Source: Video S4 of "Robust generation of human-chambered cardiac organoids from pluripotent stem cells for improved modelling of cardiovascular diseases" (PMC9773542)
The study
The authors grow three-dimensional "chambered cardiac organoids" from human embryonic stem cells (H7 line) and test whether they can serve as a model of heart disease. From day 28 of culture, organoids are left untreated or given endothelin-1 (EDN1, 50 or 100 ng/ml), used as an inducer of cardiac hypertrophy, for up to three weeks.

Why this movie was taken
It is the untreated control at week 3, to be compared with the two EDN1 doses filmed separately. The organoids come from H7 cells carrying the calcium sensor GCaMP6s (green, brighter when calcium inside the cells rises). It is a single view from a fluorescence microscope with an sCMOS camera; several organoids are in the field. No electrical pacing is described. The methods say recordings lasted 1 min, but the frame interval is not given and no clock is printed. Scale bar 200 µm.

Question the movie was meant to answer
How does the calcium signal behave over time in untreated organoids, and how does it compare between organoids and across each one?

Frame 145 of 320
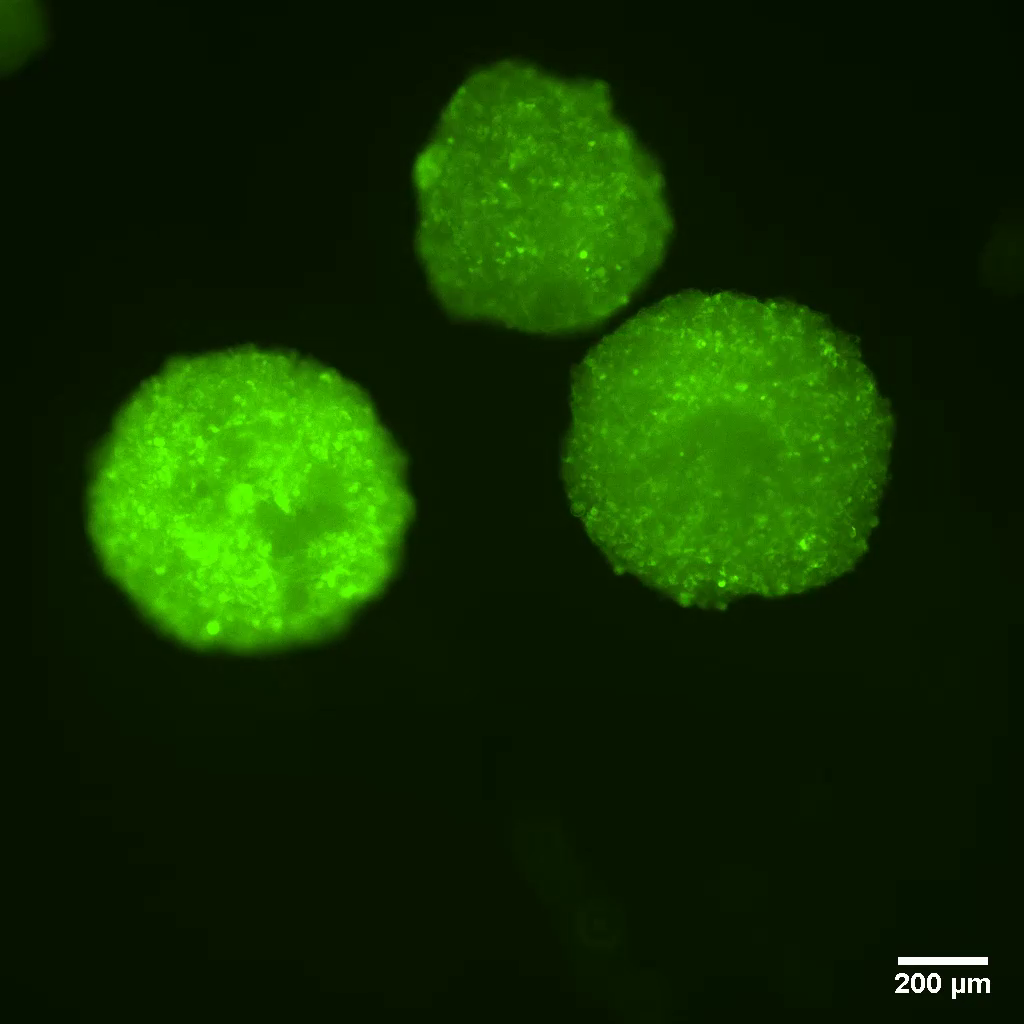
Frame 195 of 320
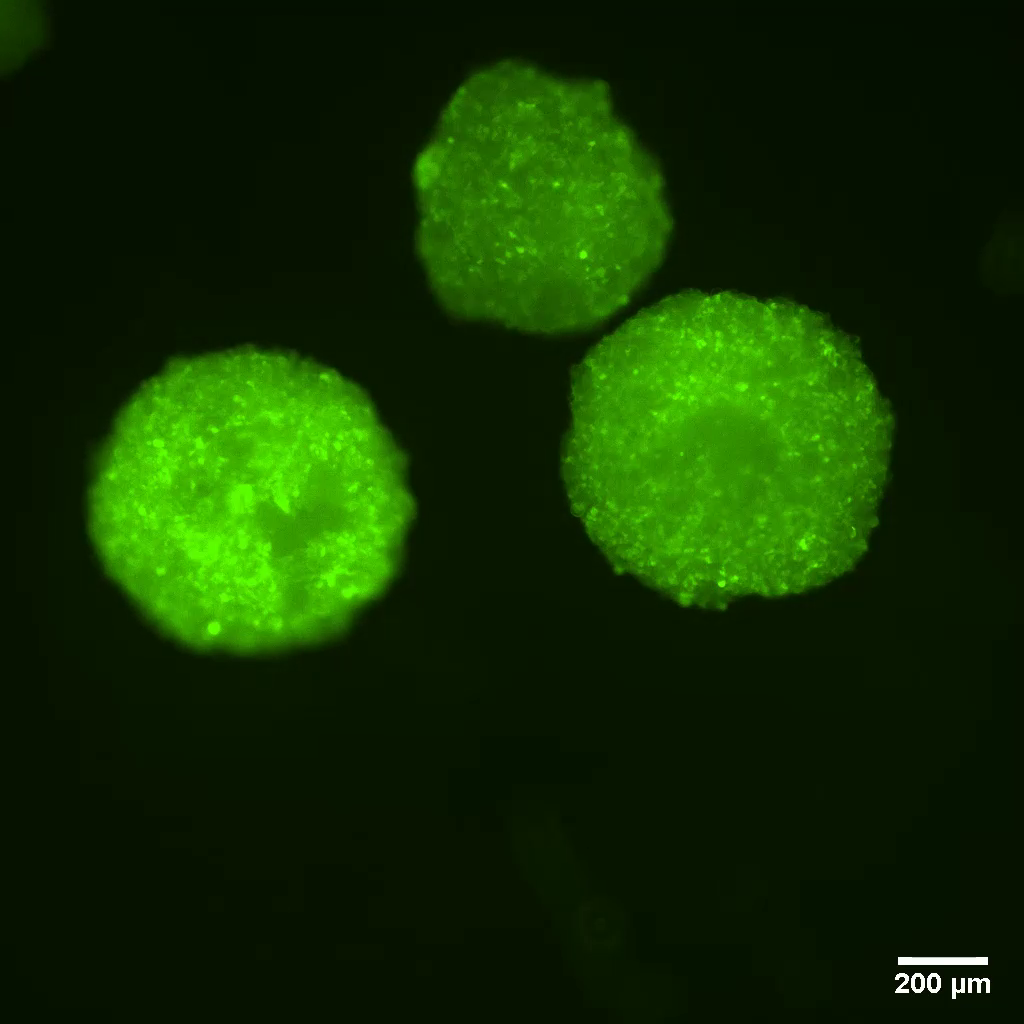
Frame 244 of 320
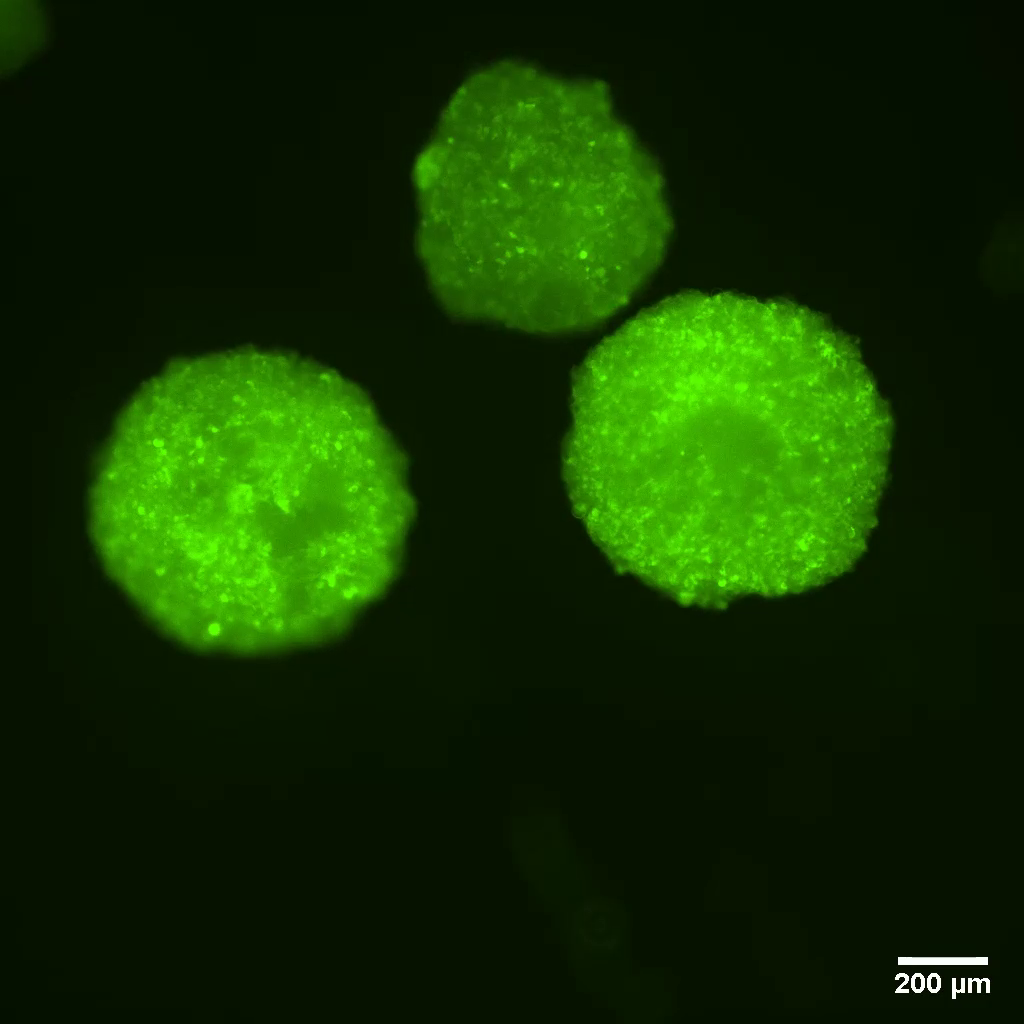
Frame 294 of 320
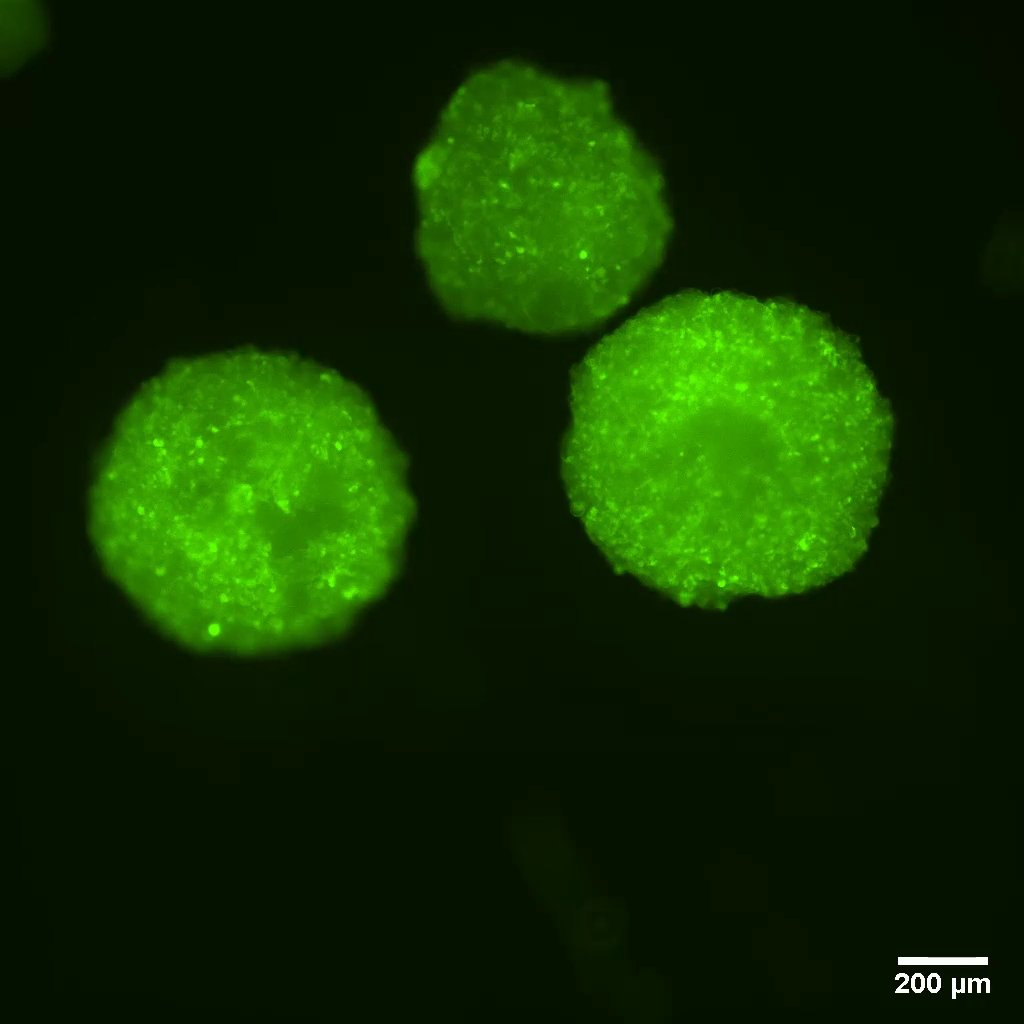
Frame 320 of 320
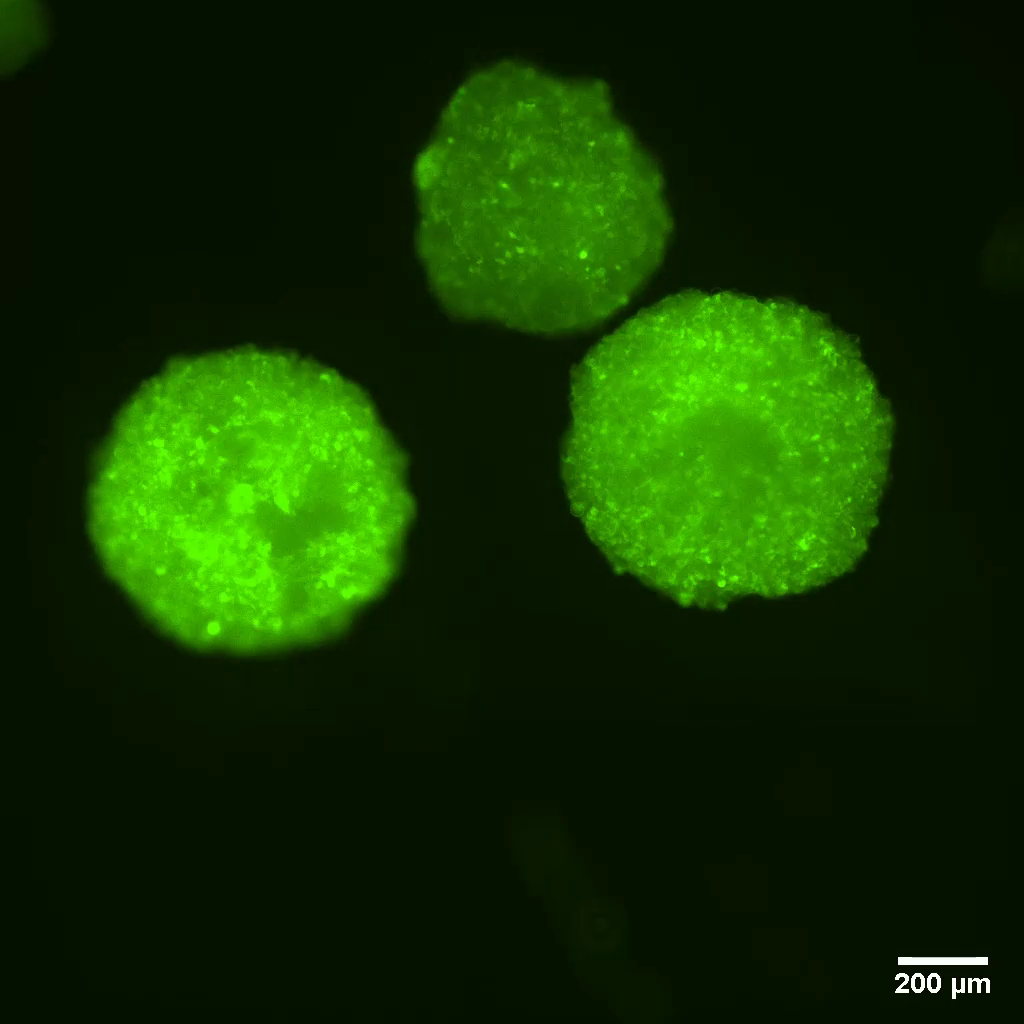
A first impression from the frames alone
The irregular organoid ends in long-short alternation, with the long interval containing the small organoid's beat. The last intervals of the larger organoid are about 11, 15, 11 and 15 frames, so it looks bigeminal rather than randomly irregular. Each two-beat span is about 26 frames, close to the small organoid's 25-frame cycle. The small organoid fires near 275 and 300, inside the two 15-frame intervals; none of its beats falls inside the 11-frame ones. This could be intrinsic alternation (refractoriness or calcium-load feedback) or a weak influence from the small organoid. There are only two repeats, and earlier small-organoid beats at similar delays were followed by 11-frame intervals, so coupling is not established.

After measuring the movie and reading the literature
An untreated heart organoid drifts into uneven beating
In one untreated dish, one of three heart organoids went from nearly even beating to an uneven, briefly short-long rhythm while its two neighbours kept steady time, and nothing measured shows that a neighbour caused it.

What could not be tested comes first: whether the pattern lasts, whether it recurs in another untreated calcium movie (none exists), and whether moving the neighbour changes it. This is 1 of 3 organoids in one movie.

The three organoids keep separate time. The small one beats every 24.4 frames (CV 1.6%), the left every 16.0 (2.9%) and the larger of the close pair every 12.8 (17%). The reported ending is there: 11.16, 14.83, 11.13 and 14.92 frames, with four timing methods agreeing within about half a frame. Its neighbours are steady in the same frames, so lost frames are not the cause, although they probably are in the 50 ng/ml movie.

The change is longer than first described. Up to beat 130, 1 of 11 intervals is long; afterwards 9 of 13 are (p = 0.03). From frame 197 the intervals run 14, 17, 14, 17, 11, 15, 11, 15. The long ones form two groups with a gap unlikely in a uniform spread (p = 0.009), though only three lie near 17. Evidence for true alternation is mixed: the run of seven large alternating changes has p = 0.09 in the whole series and 0.03-0.045 in the later part chosen after looking; turning points give p = 0.35, and neither the previous interval, pre-beat calcium nor peak predicts the next interval. A chance run is at least as likely as a short-long mechanism.

The link to the small organoid is not supported. Both its final beats fall in long intervals, but randomly shifted beats do so 52% of the time. Over the movie they do not favour long intervals (p = 0.79) and phase concentration is within shuffles (p = 0.14). With 13 beats and a gap too blurred to exclude contact, weak coupling is not disproved.

Blocked local beats were not seen in 10 of 10 long intervals. That only excludes near-full-size ones: injected beats at 30% of normal amplitude were missed every time and at 50% mostly.

The paper shows one regular control trace and per-organoid means, and aggregate contraction SD; the irregular organoid is not described. The nearest opened paper, PMC8178324, compares steady and irregular hES clusters before and after contact; cycle-length alternans is known in a pacemaker-cell model. What remains is one example, useful as a warning that a control organoid can be irregular while means hide it.

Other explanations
1. Weak influence of the small organoid (about 10%). For: edges about 9 px apart with blur, so contact is not excluded; 2 of 2 small beats in the final window lie in long intervals. Against: shifting the small train gives that 52% of the time; long intervals are not favoured (p = 0.79 overall, 0.32 late); order-2 phase concentration 0.516 has shuffle p = 0.14 (late 0.21); early small beats at similar delays sit in 11-frame intervals; two-beat span changes 31 to 26 while the small cycle does not. With 13 small beats these tests could miss weak coupling.
2. Chance run of an irregular pacemaker (about 50%): see the p values above.
3. Hidden or blocked local beat in the long intervals (not excluded, about 20% as a contributor to irregularity). None seen in 10 of 10 long intervals, but the positive control limits this: injected one-block beats were found 300 of 300 times at 75% and 100% of normal amplitude, 51 of 300 at 50%, and 0 of 300 at 30% or less. Only near-full-size local beats of about 35 um are ruled out.
4. Frame loss or timing error (<3%): neighbours regular, four estimators agree. Such loss probably affects the 50 ng movie, where both organoids have one short interval at about frames 191-206.
5. Light exposure, temperature or medium drift: cannot be excluded as trigger. The late onset fits, and both neighbours drift slightly (left and small), but neither becomes irregular.
(Percentages for 2 and 3 overlap: a blocked site could underlie an irregular pacemaker.)

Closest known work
Nearest opened: PMC8178324 (passages), spontaneous hES cardiomyocyte clusters with interbeat interval and CV, including two clusters before, during and after contact (before: 1.97 +/- 0.09 s and 1.21 +/- 0.31 s). Same: a steady and an irregular cluster compared. Different: no short-long pattern in the passages read.
PMC6773847 (passages): 21 hESC and 19 hiPSC beating bodies, hESC mean CV 0.020, Poincare plots mostly ellipsoid with 'very few' exceptions. The two regular organoids match; the large one (CV 17%) does not.
PMC3923067 (passages): mouse sinoatrial cell model giving cycle-length alternans and skipped-beat runs. Same kind of pattern, but a model.
PMC9541716 (passages): murine cultures whose beat origin shifts abruptly; a candidate cause.
PMC11666346 (not opened, abstract opening): amplitude alternans in hiPSC-CMs after isoproterenol, a different variable and drug induced.
PMC8313529 (not opened, abstract opening): mechanical communication of cardiac spheroids under compression.
Left as new: one example of grouped, briefly alternating intervals in an untreated chambered cardiac organoid.

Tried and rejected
Phase locking to small or left organoid, orders 1-3: no excess over shuffles. Small beats favouring long intervals: no. Next interval from diastolic level, peak or previous interval: no relation. Local beats in long intervals: none, but the test is blind below about half of normal amplitude. Beat-by-beat activation origin: maps dominated by a readout-like seam near row 512 in two organoids and a patch that probably saturates, so unusable. Comb fit (peak 3.06 frames, R 0.76) is dominated by the 11-frame group; replaced by the gap test. About 16% of the large organoid's pixels saturate and were left out of its trace.

